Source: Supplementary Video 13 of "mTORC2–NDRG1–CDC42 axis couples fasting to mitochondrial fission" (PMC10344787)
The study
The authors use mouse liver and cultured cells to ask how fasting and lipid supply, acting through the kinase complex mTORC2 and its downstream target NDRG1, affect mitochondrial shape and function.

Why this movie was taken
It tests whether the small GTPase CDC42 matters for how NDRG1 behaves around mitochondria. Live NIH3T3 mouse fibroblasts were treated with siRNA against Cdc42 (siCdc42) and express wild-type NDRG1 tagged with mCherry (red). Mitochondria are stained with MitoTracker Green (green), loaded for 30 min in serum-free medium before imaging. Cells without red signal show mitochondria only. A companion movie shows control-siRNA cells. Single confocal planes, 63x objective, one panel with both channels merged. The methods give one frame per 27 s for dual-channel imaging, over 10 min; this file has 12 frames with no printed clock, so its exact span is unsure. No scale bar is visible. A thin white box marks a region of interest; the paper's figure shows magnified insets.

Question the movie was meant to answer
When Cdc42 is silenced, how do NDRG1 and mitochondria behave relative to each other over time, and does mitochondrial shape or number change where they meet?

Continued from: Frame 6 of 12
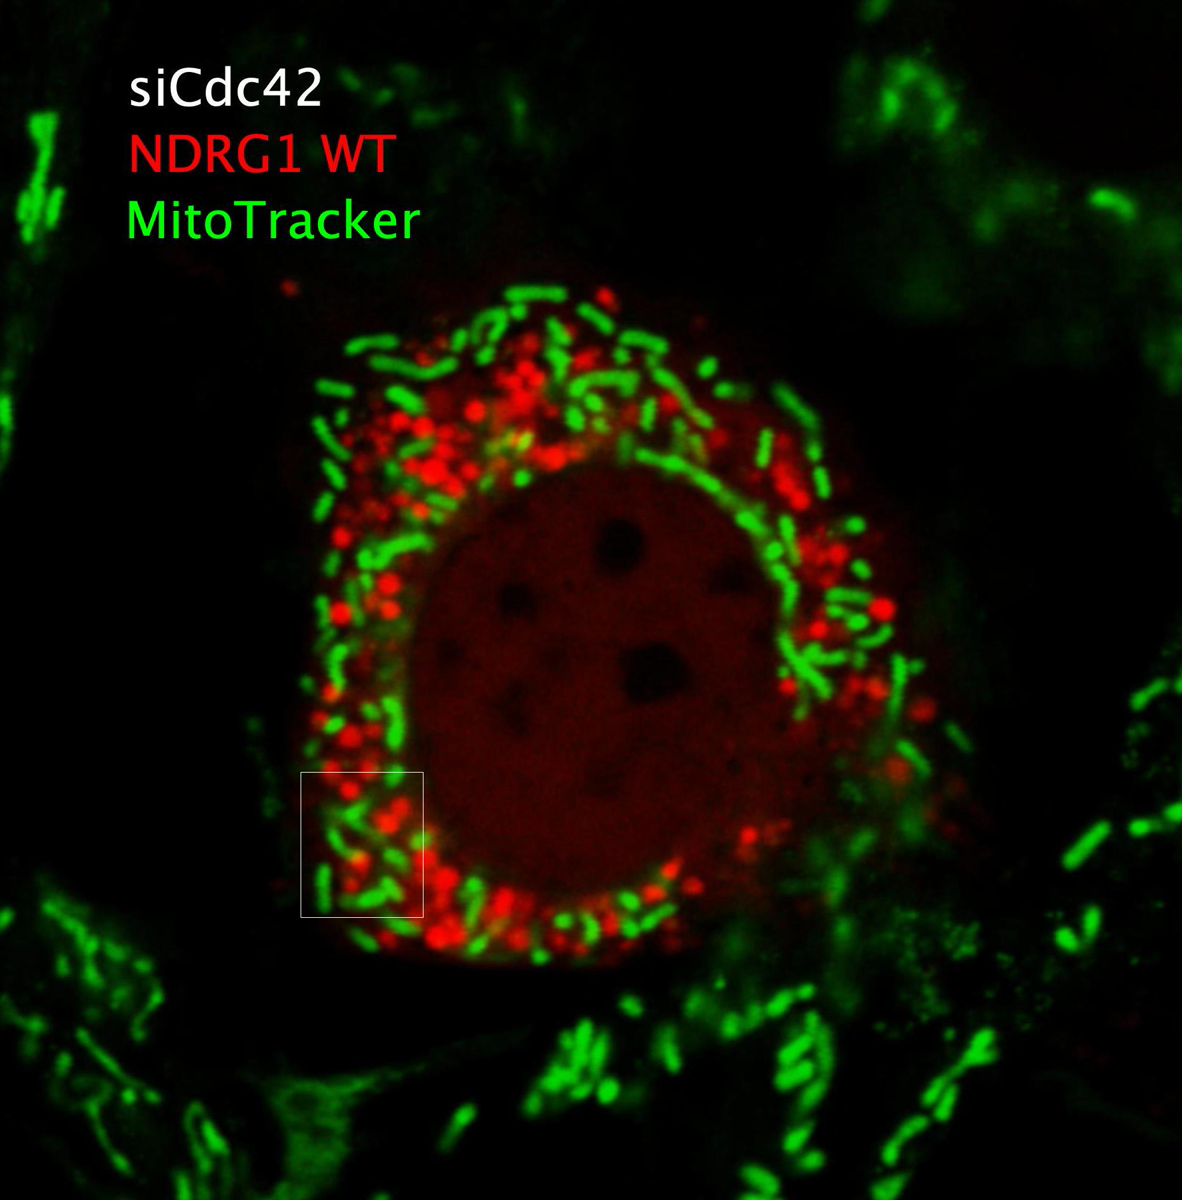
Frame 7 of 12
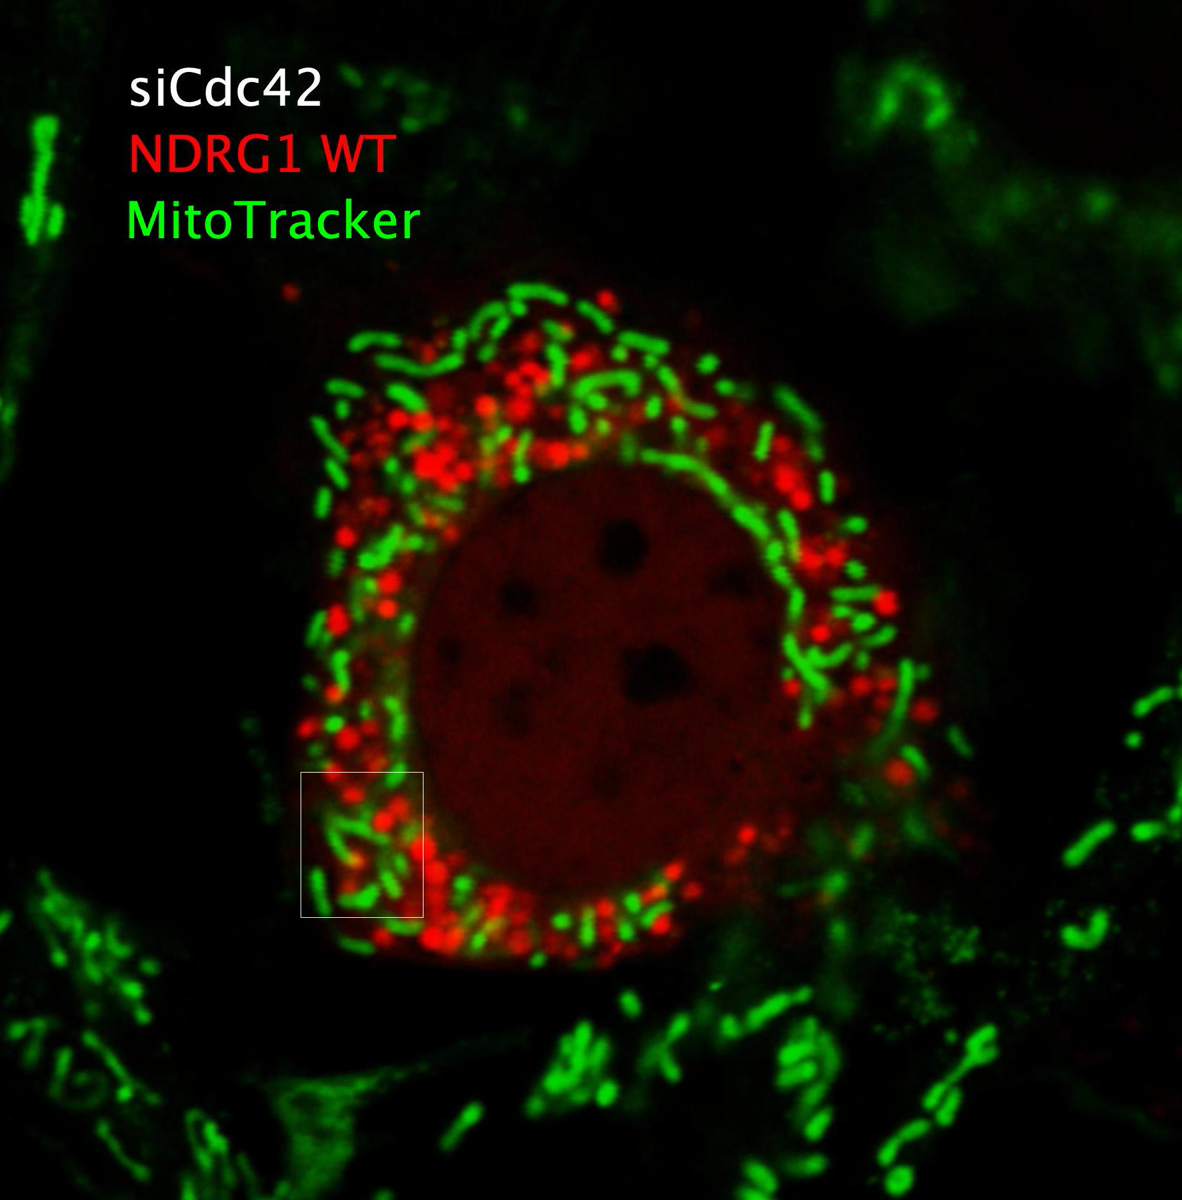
Along the left nuclear edge above the box, a faint link again runs from the perinuclear mitochondrion toward the short piece below it. The two have been apart, close and apart before, so this suits neighbours that move in and out of contact, or a dim stretch crossing the focal plane, rather than a completed cut.

In the boxed region, the slender rod is still unbroken and overlaps NDRG1 more clearly at its lower end, so the looser association I described last time was brief. Its upper end now meets the neighbouring rod in a sharp bend, with no gap that can be resolved for the first time; earlier it only came close. Contact and fusion look alike here. The neighbour's far arm reaches down past an NDRG1 punctum. Lower in the box, the bent shape has separated into two pieces, favouring contact or overlap over fusion there.

Higher on the left nuclear edge, a continuous rod now looks shorter and thins before an inner piece, but signal still bridges them, so undulation through the plane explains it better than division. The large NDRG1 clusters largely hold their places.

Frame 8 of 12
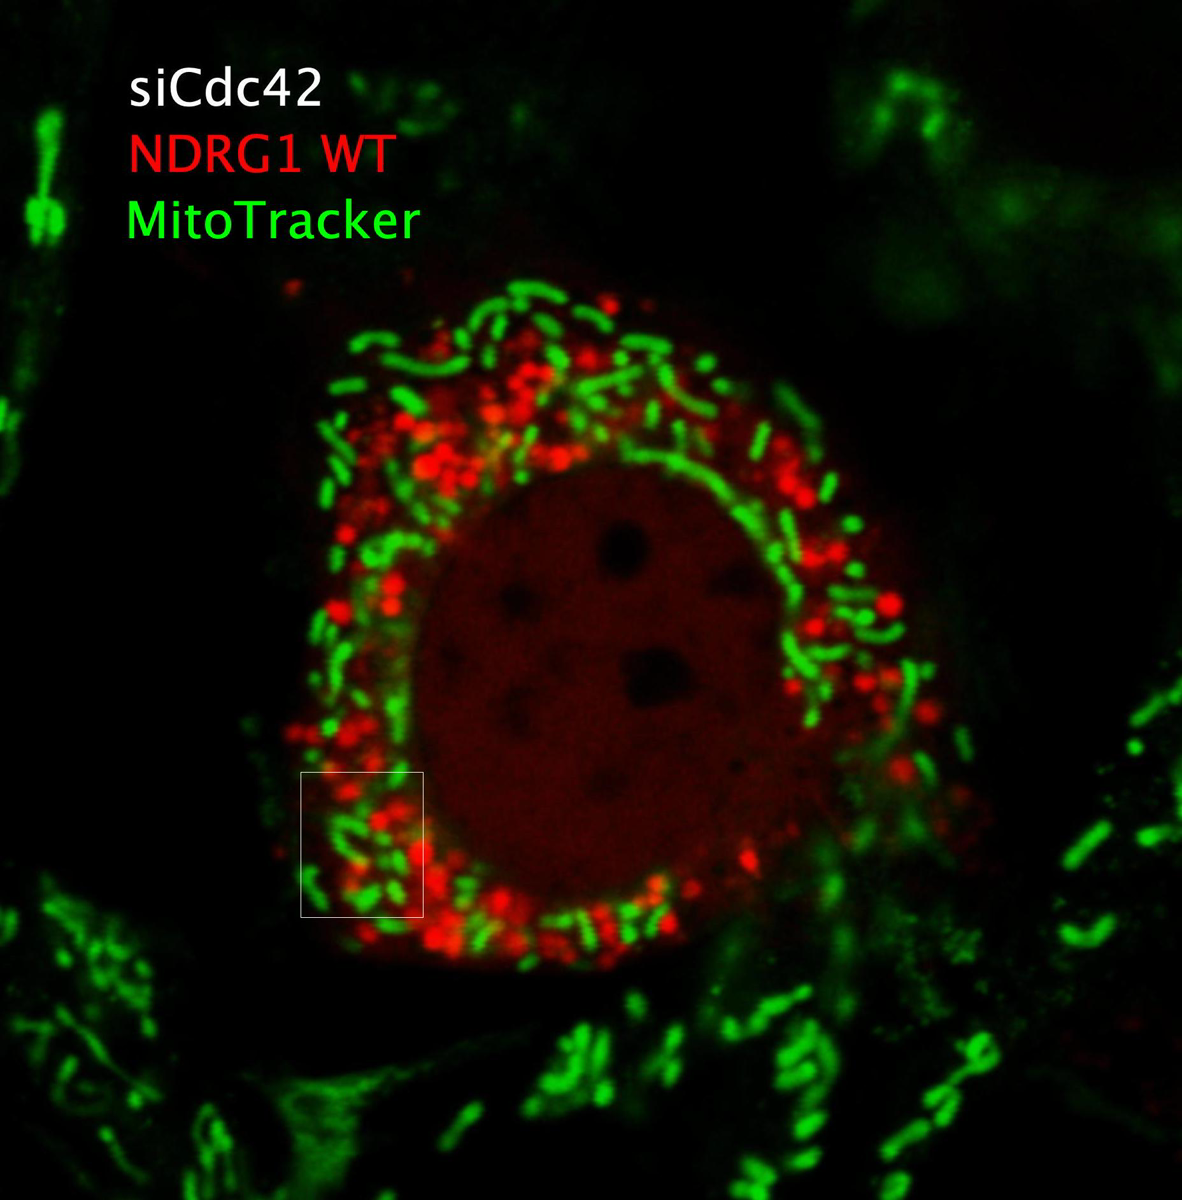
The mitochondria keep flexing and shifting contacts. High on the left nuclear edge, the thinned rod again forms one continuous, hooked tubule, so last time's narrowing was probably a dip out of the plane. Just above the box, the faint link I described is lost and the gap reopens, as expected of two mitochondria that only approach each other.

In the boxed region, the slender rod remains unbroken, with NDRG1 still at its lower tip. Its upper junction with the neighbour persists as a rounder hook, which makes fusion somewhat more plausible but not established. The neighbour's far arm changes most: its outer part, continuous one frame ago, is now a separate short piece, and the gap lies against an NDRG1 punctum. This is the best candidate so far for a cut where NDRG1 meets a mitochondrion, but the gap must last, since tilting would look the same for one frame.

At the lower right nuclear edge, NDRG1 puncta have regrouped into one brighter, elongated spot, while the large clusters largely stay put. With Cdc42 silenced, NDRG1 therefore still sits beside mitochondria, and whether any divides there is unsettled.

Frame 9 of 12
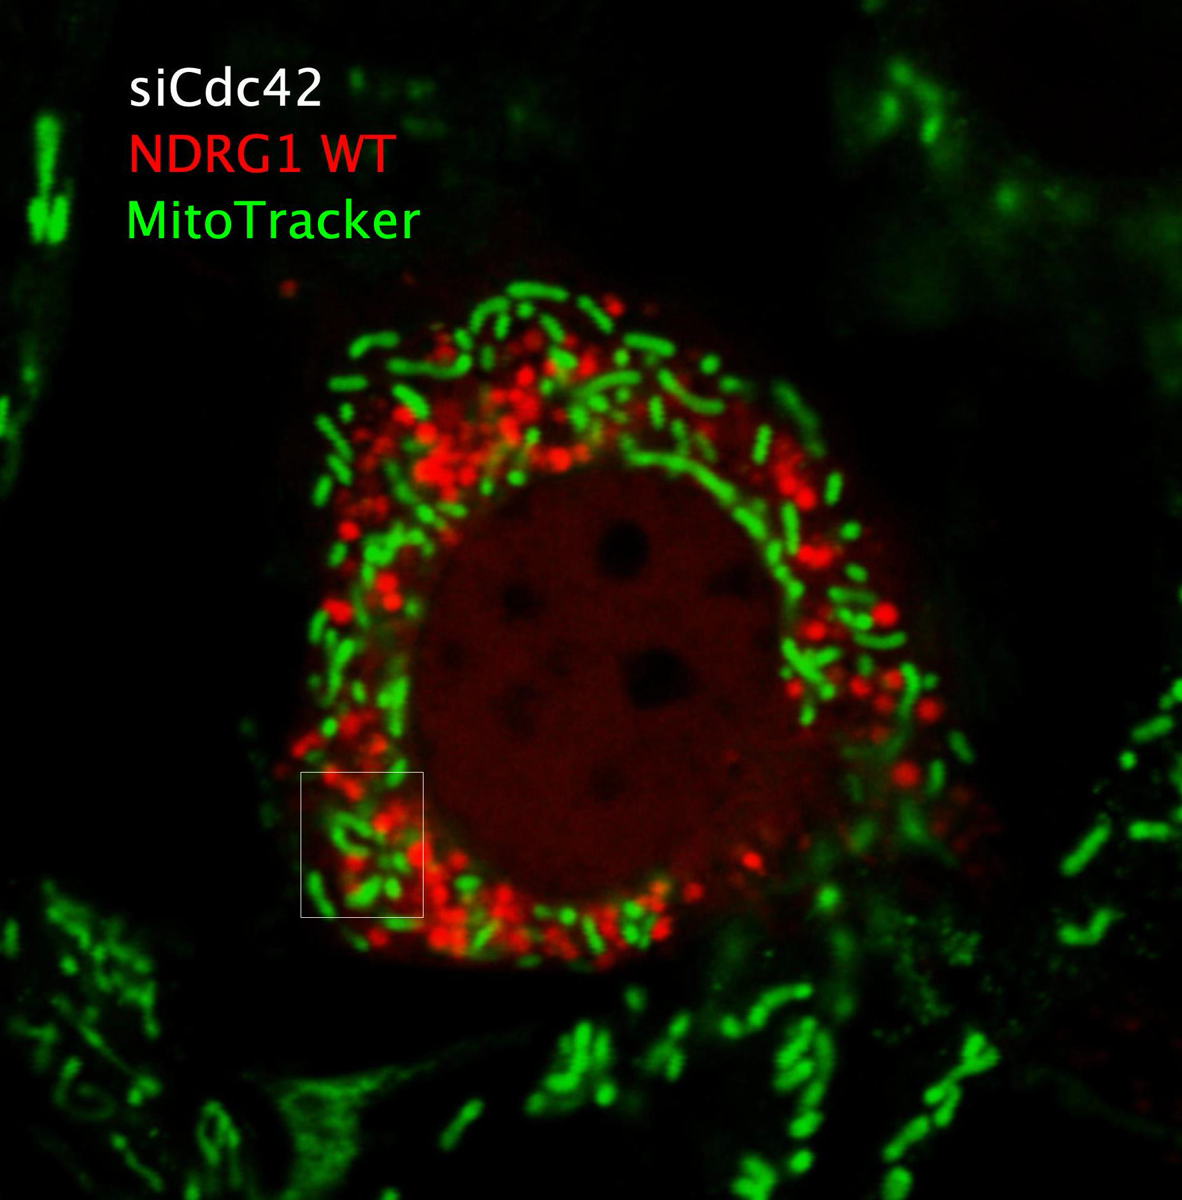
The mitochondria keep bending and shifting contacts, still without a convincing division. In the boxed region, the gap in the neighbour's far arm beside an NDRG1 punctum nearly closes: the outer piece touches the arm again, though it is smaller and dimmer. A completed cut can be followed by renewed contact, but a gap that opens for one frame suits a tilting tubule better. The slender rod and its neighbour keep their hooked shape for another frame, with NDRG1 still near the lower end, now more beside the tip. This shared persistence makes fusion more plausible than before, although two rods pressed together would look alike. Just above the box, the short piece remains separate from the perinuclear mitochondrion, as it was in the first frames.

The beaded line hugging the upper-right nuclear edge keeps signal between its beads despite NDRG1 puncta close by. It may be one constricted tubule or several mitochondria end to end, but it does not come apart over this interval.

NDRG1 stays punctate. Right of the nucleus, two neighbouring puncta draw together into an almost merged pair, as docking vesicles might, and the elongated spot at the lower right nuclear edge persists. The cluster above the nucleus rearranges clearly, so large clusters are not fixed either.

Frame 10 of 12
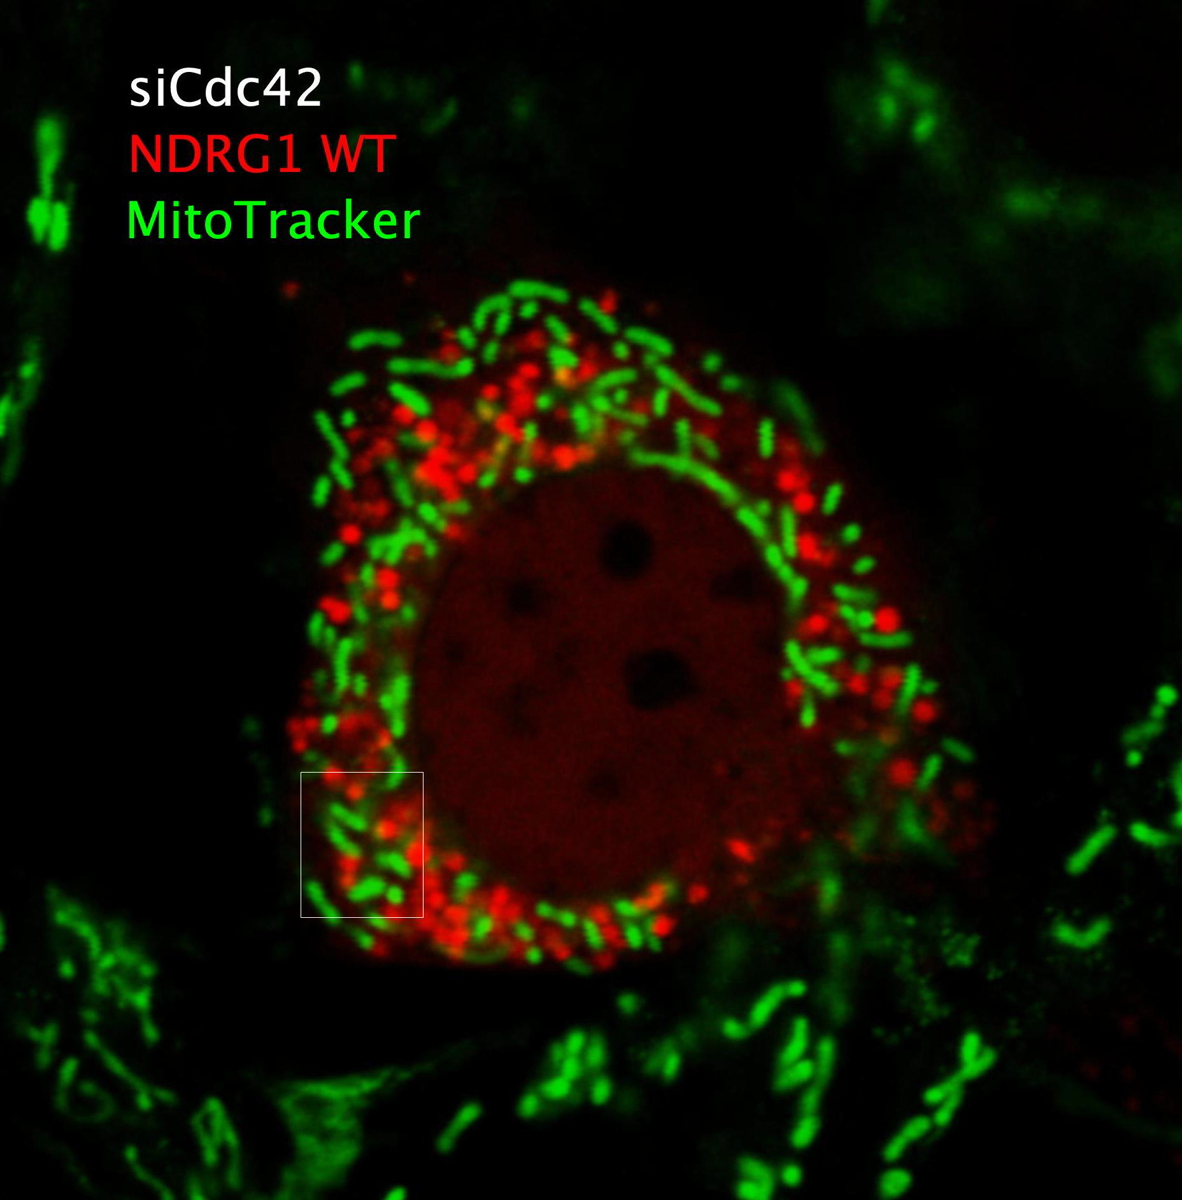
The hooked mitochondrion in the boxed region comes apart into two short rods lying nearly parallel, one above the other. The split falls at the bend where the slender rod met its neighbour, and that bend had itself formed only a few frames ago. The simplest reading is two mitochondria that pressed together and then let go, so the fusion I had begun to favour now looks less likely. Brief fusion followed by division there is also possible. NDRG1 remains at the lower end of the slender rod, away from the split, so this separation does not mark an NDRG1 contact site. The outer piece of the neighbour's far arm has dimmed to a trace beside its NDRG1 punctum, more as if it left the plane than as a detached fragment.

Just above the box, the short piece reaches upward again but stays separated from the perinuclear mitochondrion, with an NDRG1 punctum near the gap. Under the nucleus, a tight knot of mitochondria loosens into distinct short rods, probably by repositioning. The elongated NDRG1 spot at the lower right nuclear edge shifts slightly but persists. The cluster above the nucleus is loosening into separate puncta, by spreading or by some leaving the plane, while the upper-left cluster keeps its place.

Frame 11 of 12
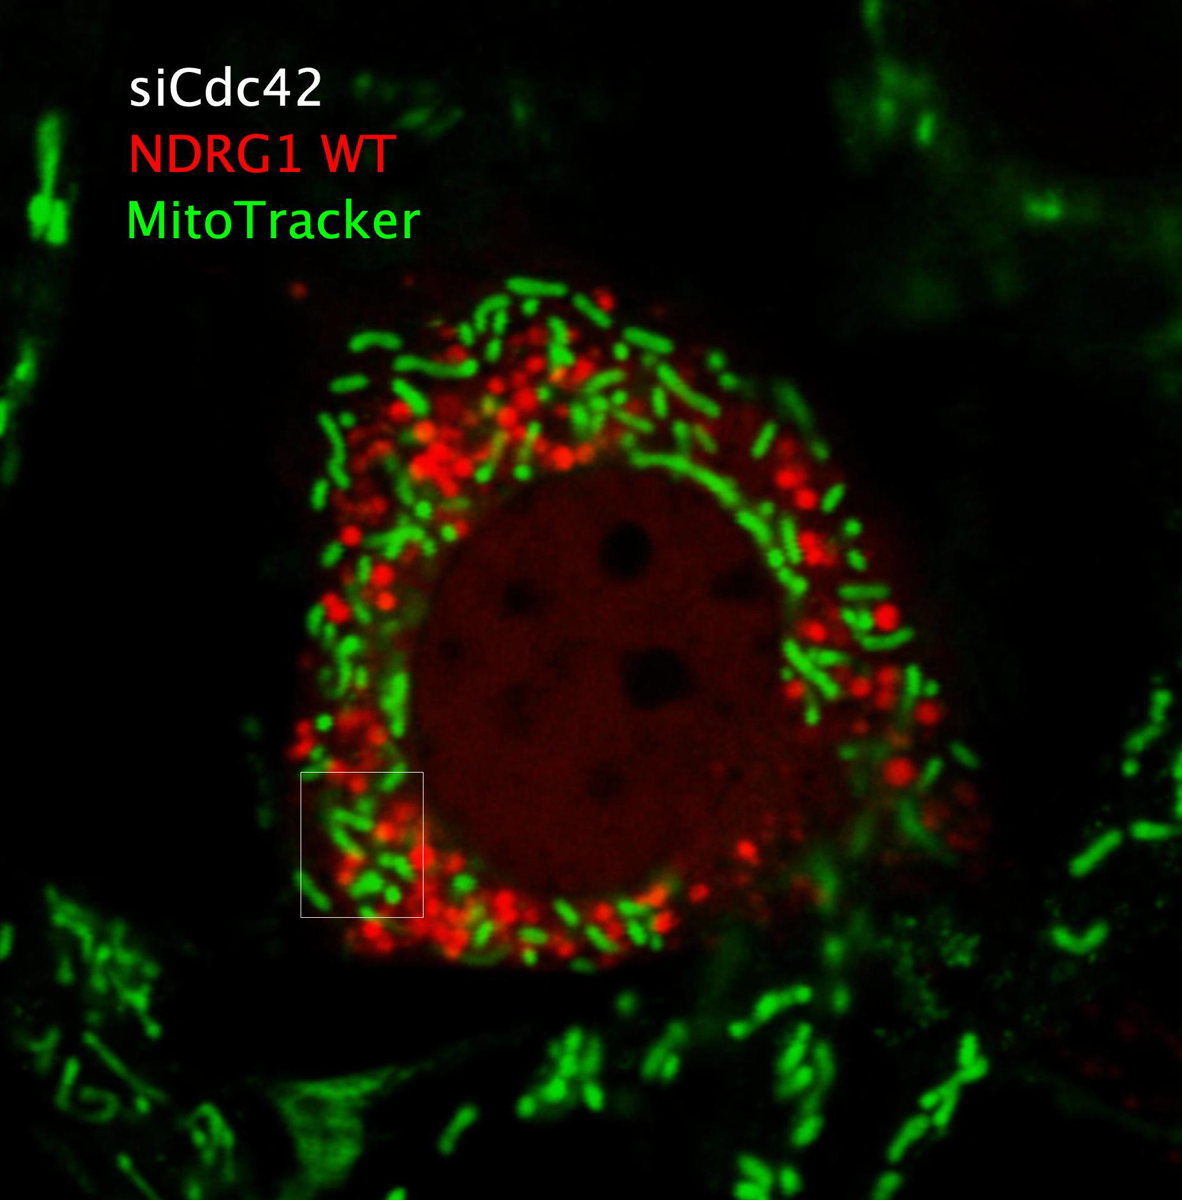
The mitochondria keep making and breaking contacts. In the boxed region, the slender rod and its neighbour, apart one frame ago, draw together again into a sharp bend at the same end, though a dim gap can still be made out. Repeated approach and parting at one spot suits two mitochondria that touch and release better than fusion and division, though brief fusion remains possible. NDRG1 still sits beside the slender rod's lower end, away from the bend.

At the lower outer corner of the box, a rod near the cell edge loses the piece that had lined up below it, and NDRG1 puncta move in close by. That piece was already a separate mitochondrion several frames ago and never joined the rod without a gap, so it most likely tilted away or moved. This is not good evidence for a cut at NDRG1.

The line along the upper-right nuclear edge stays beaded, with dips no deeper than in recent frames, so nothing shows new constriction. The elongated NDRG1 spot at the lower right nuclear edge becomes more compact. The cluster above the nucleus keeps loosening, while the upper-left cluster largely stays put.

